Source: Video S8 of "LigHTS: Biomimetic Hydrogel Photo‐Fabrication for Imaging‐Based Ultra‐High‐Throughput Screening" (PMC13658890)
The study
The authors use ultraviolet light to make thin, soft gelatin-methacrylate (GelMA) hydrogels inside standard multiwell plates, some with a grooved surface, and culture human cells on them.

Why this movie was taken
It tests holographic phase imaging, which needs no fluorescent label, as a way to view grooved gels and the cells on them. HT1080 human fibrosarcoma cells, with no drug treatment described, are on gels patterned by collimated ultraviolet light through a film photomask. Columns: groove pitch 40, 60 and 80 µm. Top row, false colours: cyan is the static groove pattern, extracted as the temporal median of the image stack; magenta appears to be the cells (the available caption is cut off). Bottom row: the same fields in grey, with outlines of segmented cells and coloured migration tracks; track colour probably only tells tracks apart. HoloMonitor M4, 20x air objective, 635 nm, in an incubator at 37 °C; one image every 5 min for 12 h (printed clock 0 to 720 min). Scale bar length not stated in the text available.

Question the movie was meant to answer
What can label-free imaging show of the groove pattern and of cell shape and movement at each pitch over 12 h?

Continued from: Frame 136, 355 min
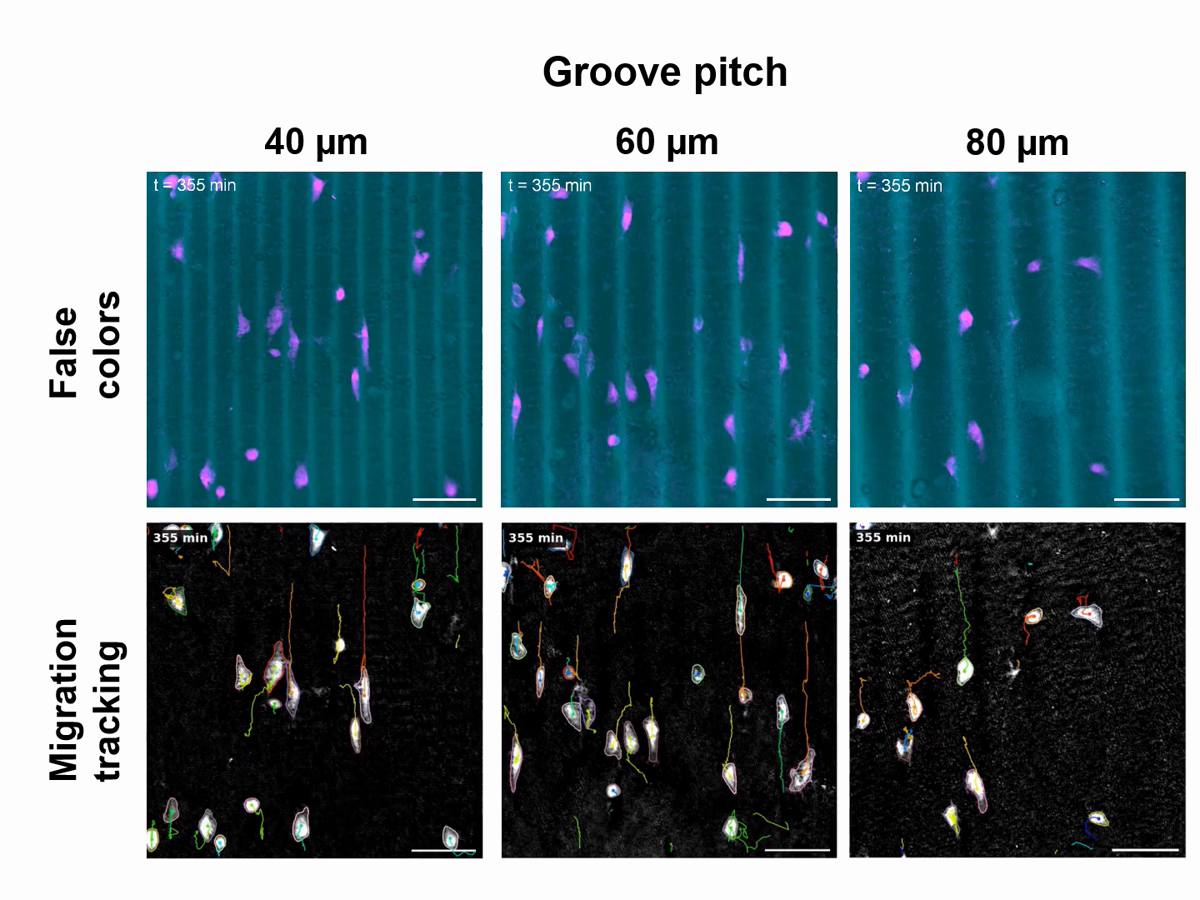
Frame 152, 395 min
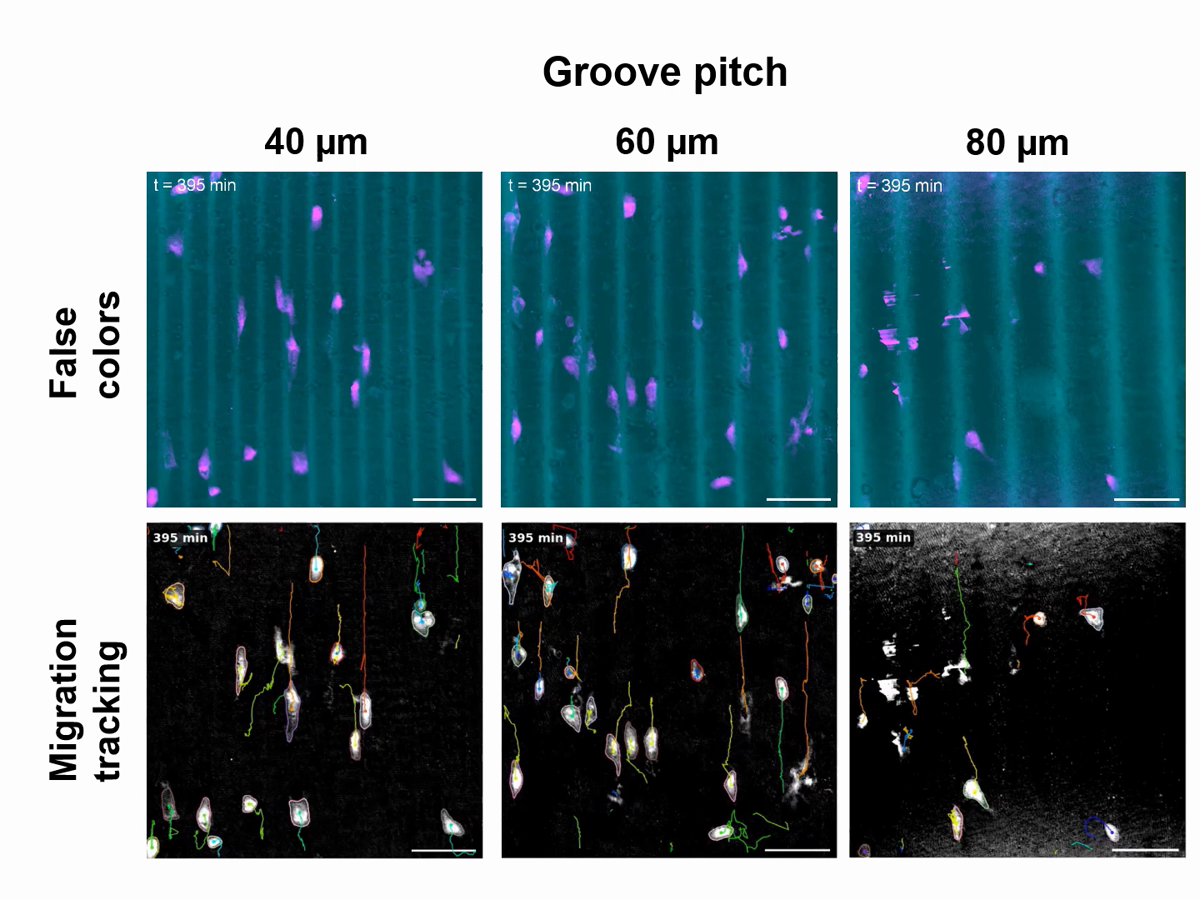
Two of the 60 µm cells that had rounded now become two bodies each, the first good evidence of proliferation. The lower-left ball, round for about 35 min, stretches into a dumbbell at 360 min and is two near-equal bodies at 365 min; they move apart and flatten, as expected of cleavage and re-spreading. The upper-right ball follows a stranger course: it stays compact to about 370 min, sprouts arms, splays into a branched sheet by 385 min and parts into two bodies of similar area at 390 min. Division with early re-spreading is probable, but tearing of a spread cell is possible.

Guidance still supplies an axis without fixing a direction. At 60 µm, a right-hand cell continues along its groove opposite to its right-edge neighbour's earlier run, so polarity is probably chosen within each cell. That neighbour stays splayed into branches.

At 40 µm, the broad central cell gathers into a denser body by about 360–365 min, then lengthens along the groove, and the three-cornered cell beside it narrows too. Contraction may have cleared sideways adhesions first. An upper cell advances about one pitch.

At 80 µm, a lower compact cell elongates along the groove. The left-hand cells, intact at 390 min, look shredded in stripes at 395 min, probably a phase-reconstruction error rather than cell death.

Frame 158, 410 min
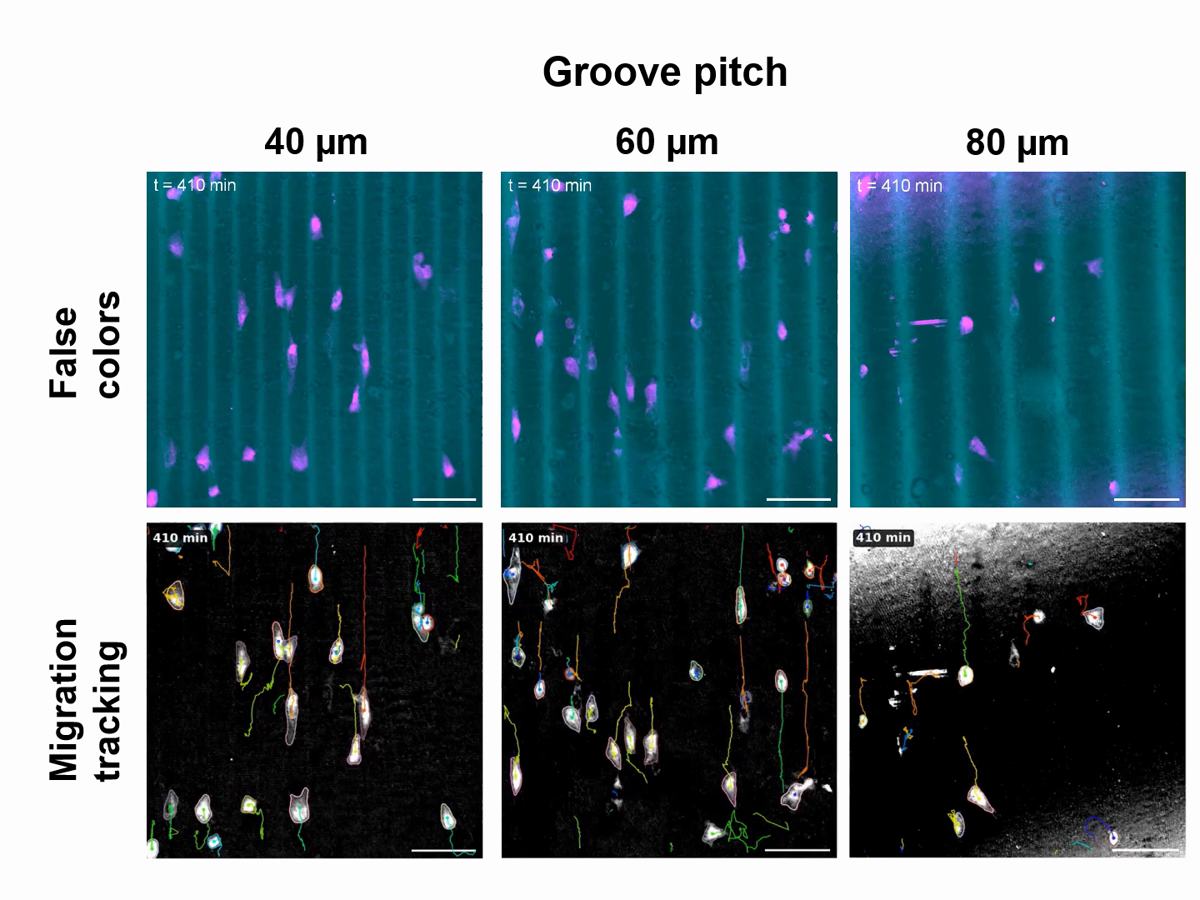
Splayed cells are now drawing in their branches, showing that loss of guided shape can be followed by active contraction. At 60 µm, the branched right-edge cell withdraws its separate arms and gathers into a denser, oblique body by 410 min. This coordinated shape change makes lasting membrane damage less likely, although the cell has not regained the groove axis. Near the upper right, the two bodies that parted at about 390 min behave differently: the upper one is already rounded, while the lower, ragged crosswise one compacts beneath it within about 10 min, probably as myosin pulls in weakly attached edges. Both survive as separate bodies of similar size, which fits daughters better than a cell and its torn fragment.

At 40 µm, the oblique lower-right cell narrows toward the groove axis, while the lower central spindle slides slightly along its groove. The upper central cell, still joined to the spindle below by a thin strand at 395 min, pulls free and forms a forked outline, so competing protrusions still oppose alignment.

At 80 µm, the left-hand cells are intact at 400–405 min, supporting reconstruction failure rather than death; shredding recurs at 410 min. The upper-right cell keeps its corners as one body.

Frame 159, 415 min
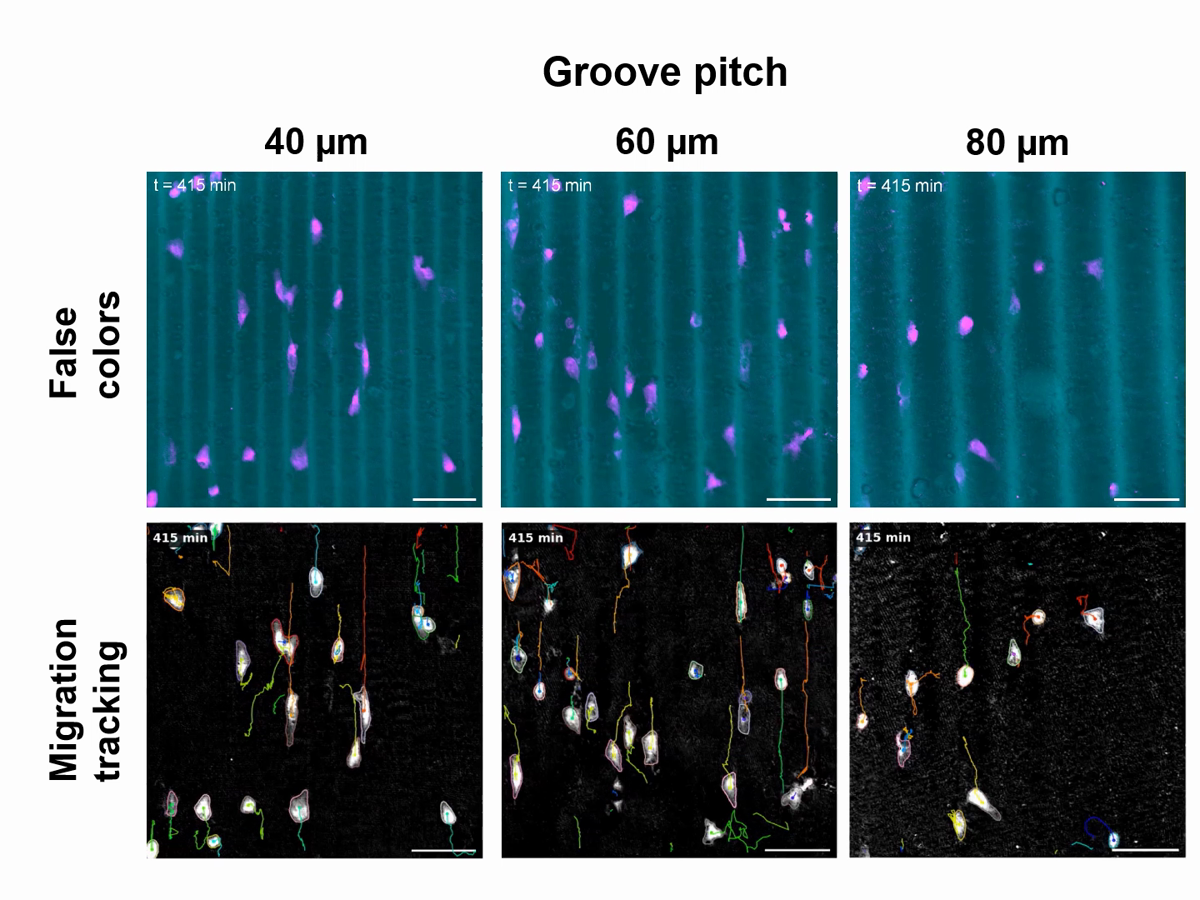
The cells barely remodel in these 5 minutes, and the main gain is confidence that the left-hand 80 µm cells are alive. The compact, phase-dense cell and the thin, forked cell lying roughly along the groove are whole again, and the small cell at the edge never broke up. Because the background haze clears in the same step, reconstruction failure is now by far the better reading than death, and track kinks from the shredded frames should not be taken as migration.

The neighbouring compact cell stays rounded as one body, while the upper-right cell keeps its corners, so competing adhesions probably still hold it off the groove axis.

At 60 µm, the right-edge cell remains oblique and arm-bearing, so its contraction has not yet restored guidance. The two upper-right bodies that came from one cell now touch, so probable daughters are keeping or remaking contact. At 40 µm, the forked upper cell and the aligned spindles essentially hold their shapes.

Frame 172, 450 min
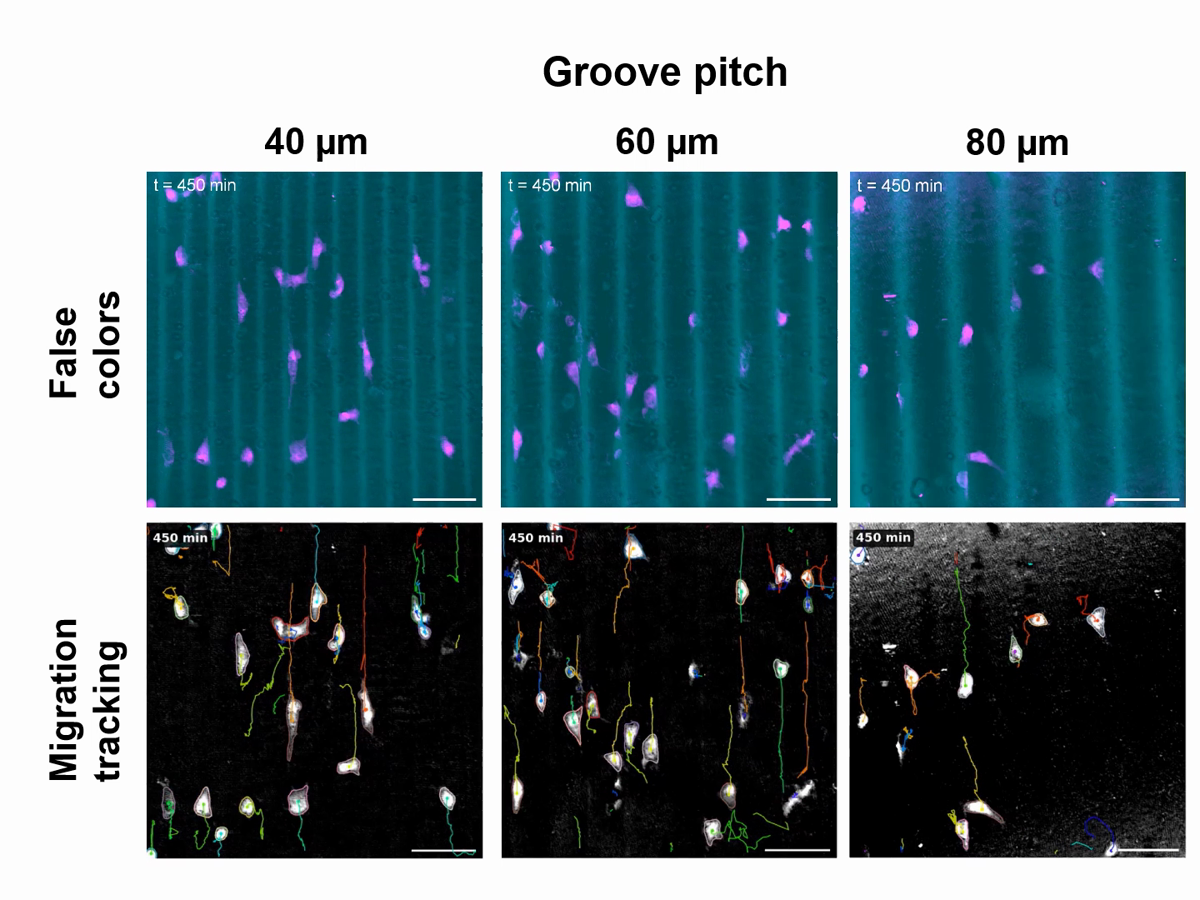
Cell contact and crosswise protrusion now compete openly with guidance at 40 µm. The forked upper cell extends one arm sideways from about 430 min, while the cell above slides most of a pitch down its groove; by 450 min they form a curved bridge spanning the grooves. Sideways adhesions have probably held long enough to oppose the topography, though touching cannot be distinguished from adhesion. Lower down, a groove-aligned spindle gathers and becomes a short crosswise body, whereas the lower central spindle lengthens its tail along the groove.

At 60 µm, the splayed right-edge cell draws out into a thin, ragged oblique strand, so its earlier contraction did not restore guidance. The two upper-right bodies press together into one outline from about 440 min; since they arose from one cell, close contact between daughters is the simplest reading. The smaller pair at the lower left, from the cell that cleaved at about 365 min, stays in line along the groove.

At 80 µm, the rounded cell lengthens slightly along its groove, still undivided, consistent with re-spreading. The forked cell closes into a thin spindle nearer the groove axis; its further fading coincides with background haze, so I would not read that as retraction.

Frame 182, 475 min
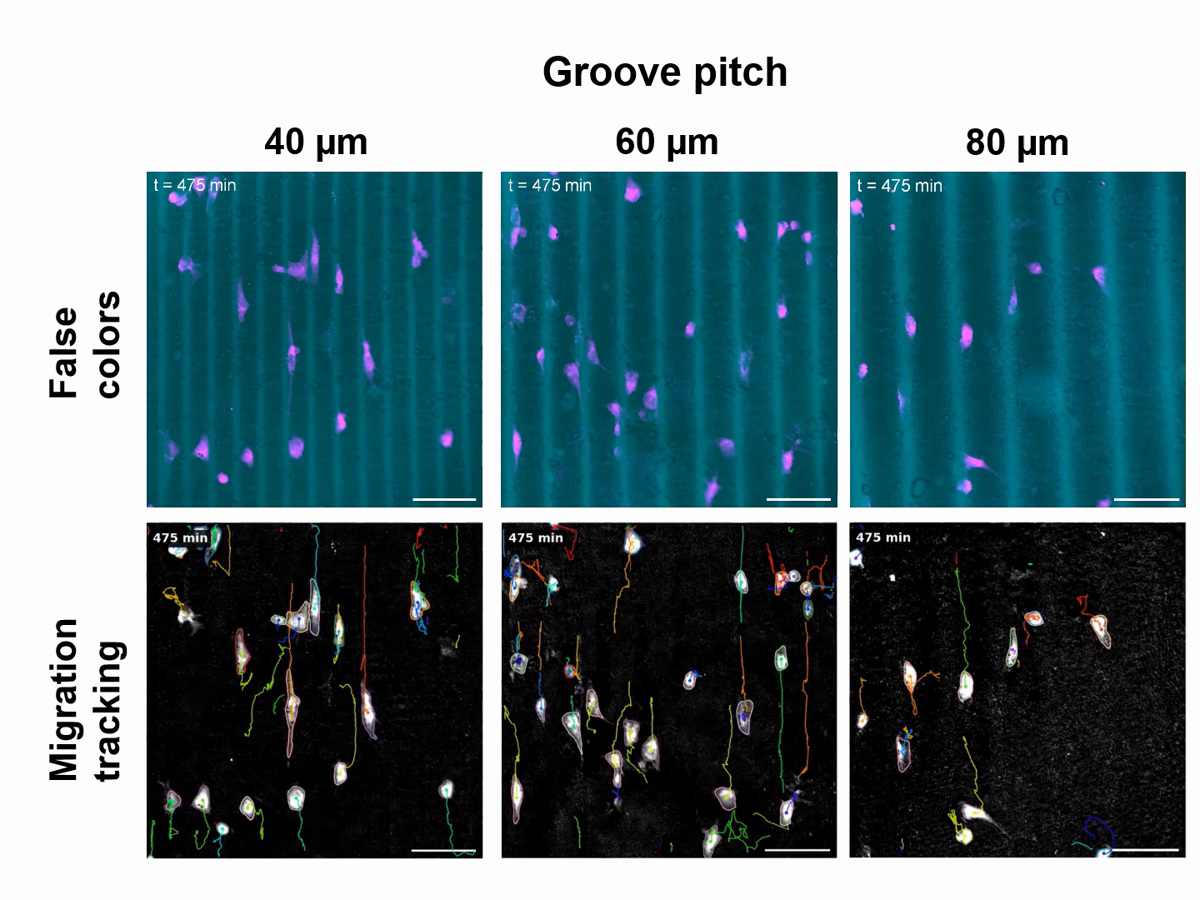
Guidance is recovering in several cells that had broken away from it, and contraction seems to be the route back. At 60 µm, the splayed right-edge cell pulls its ragged oblique strand into a dense body within about 5 min, then stands roughly along the groove by 475 min, still with a few side projections. Myosin probably stripped its crosswise adhesions, leaving axial protrusion favoured. It needed this second, faster collapse to realign, and the recovery argues further against lasting damage.

At 40 µm, the short crosswise cell likewise compacts, then turns upright. The curved bridge becomes angular as its right-hand cell stretches along the groove, while the left part keeps a thin sideways arm, so contact still competes.

At 80 µm, the upper-right cell narrows obliquely and a neighbouring cell lengthens near the groove axis, but the lower cell keeps a crosswise tail. The upper-right 60 µm pair opens again into two bodies by 475 min, which supports two lasting daughter cells over a single re-fused one.

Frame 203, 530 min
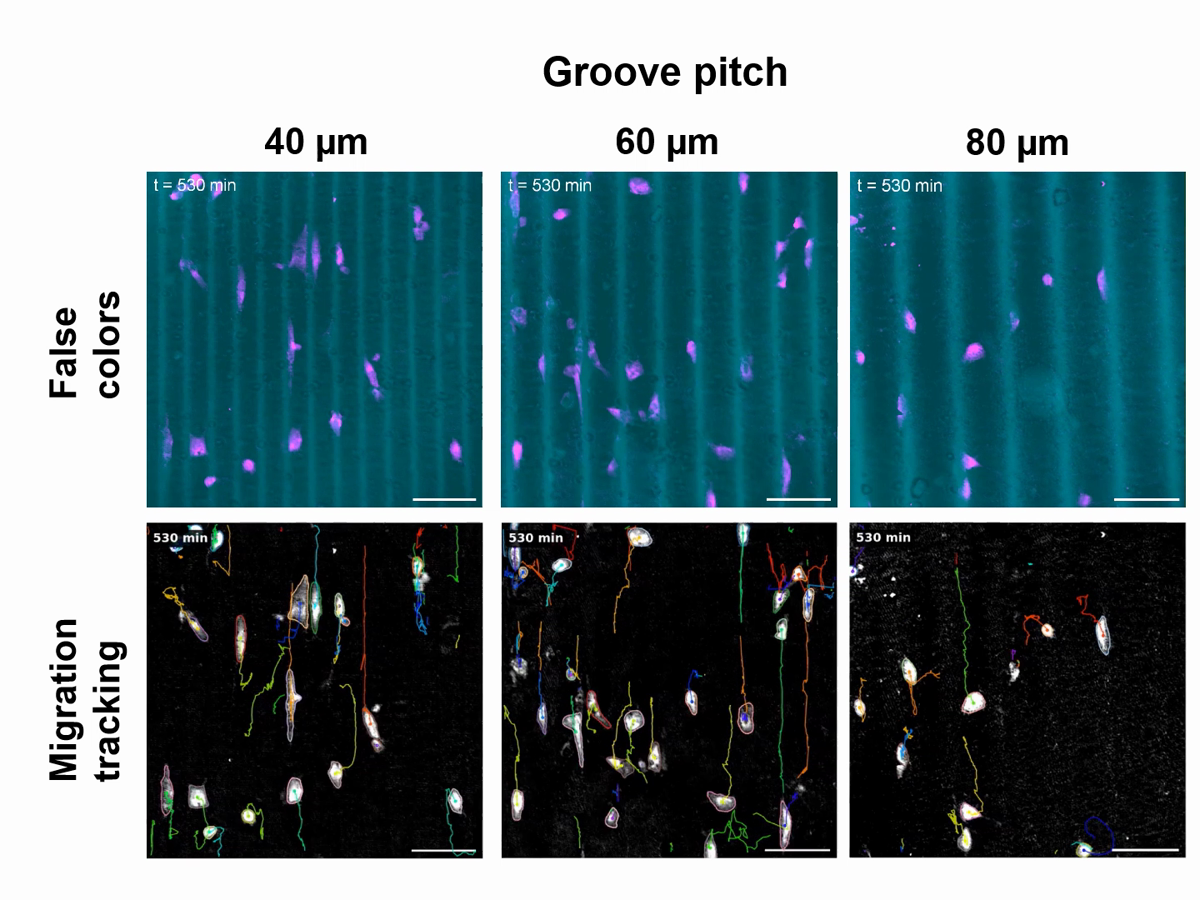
Guidance regains ground as cells that had spread sideways return to the groove axis. At 60 µm, the formerly splayed right-edge cell loses its side projections and lengthens into a groove-aligned spindle by 530 min, completing the recovery that followed its collapse. Two cells farther up advance along their grooves, one by roughly a full pitch, so axial shape and persistent travel still coexist. The two upper-right bodies pull apart on a thinning strand, one moving up and the other down, as independent cells would. Nearby, however, a central cell extends crosswise toward its neighbour, probably because contact redirects protrusion.

At 40 µm, the bridge straightens: from about 485 min its left cell thins the sideways arm and spreads upright into a tall triangle beside its partner, so contact need not prevent alignment. The arm's tip stays anchored where it was. A lower-left compact cell also becomes a spindle.

At 80 µm, the upper-right cell finally aligns by about 505 min, and a lower cell draws in its crosswise tail by 530 min. Its neighbour to the left instead stretches obliquely, then snaps into a compact body at its leading end by about 520 min, consistent with rear release. The adjacent faint spindle shrinks too; retraction or partial detachment could explain this.

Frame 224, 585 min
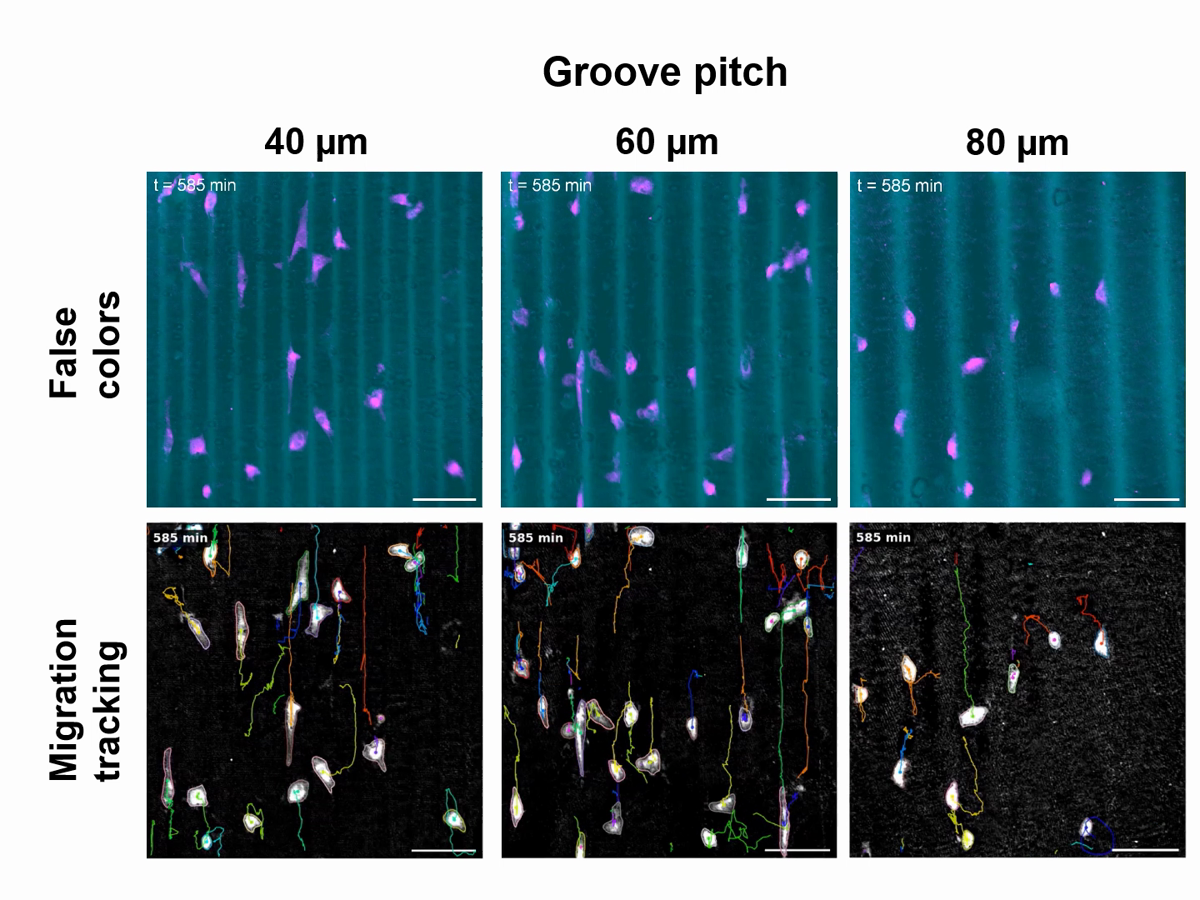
Contact now interrupts guided runs that the grooves had kept straight. At 60 µm, a cell that had migrated far along its groove meets others near the upper right. By about 565–575 min the group lies obliquely across the grooves, where cell contact probably redirects protrusion; one neighbour remains separate above. Guidance still deepens elsewhere: the recovered right-edge cell thins into a longer spindle, and the central cell that had reached crosswise becomes more compact.

At 40 µm, the aligned upper partners diverge: the left lengthens along its groove while the right becomes three-cornered lower down. The lobed upper-right cluster turns oblique and resolves into two bodies, favouring two cells over blebbing, though their origin remains unclear. A lower-right spindle contracts into a compact, cornered cell.

At 80 µm, a lower cell loses its crosswise point by about 565 min, narrows and moves along the groove away from its neighbour, probably after side adhesions release. A compact cell above instead stretches crosswise by 585 min, so axis choice remains reversible.

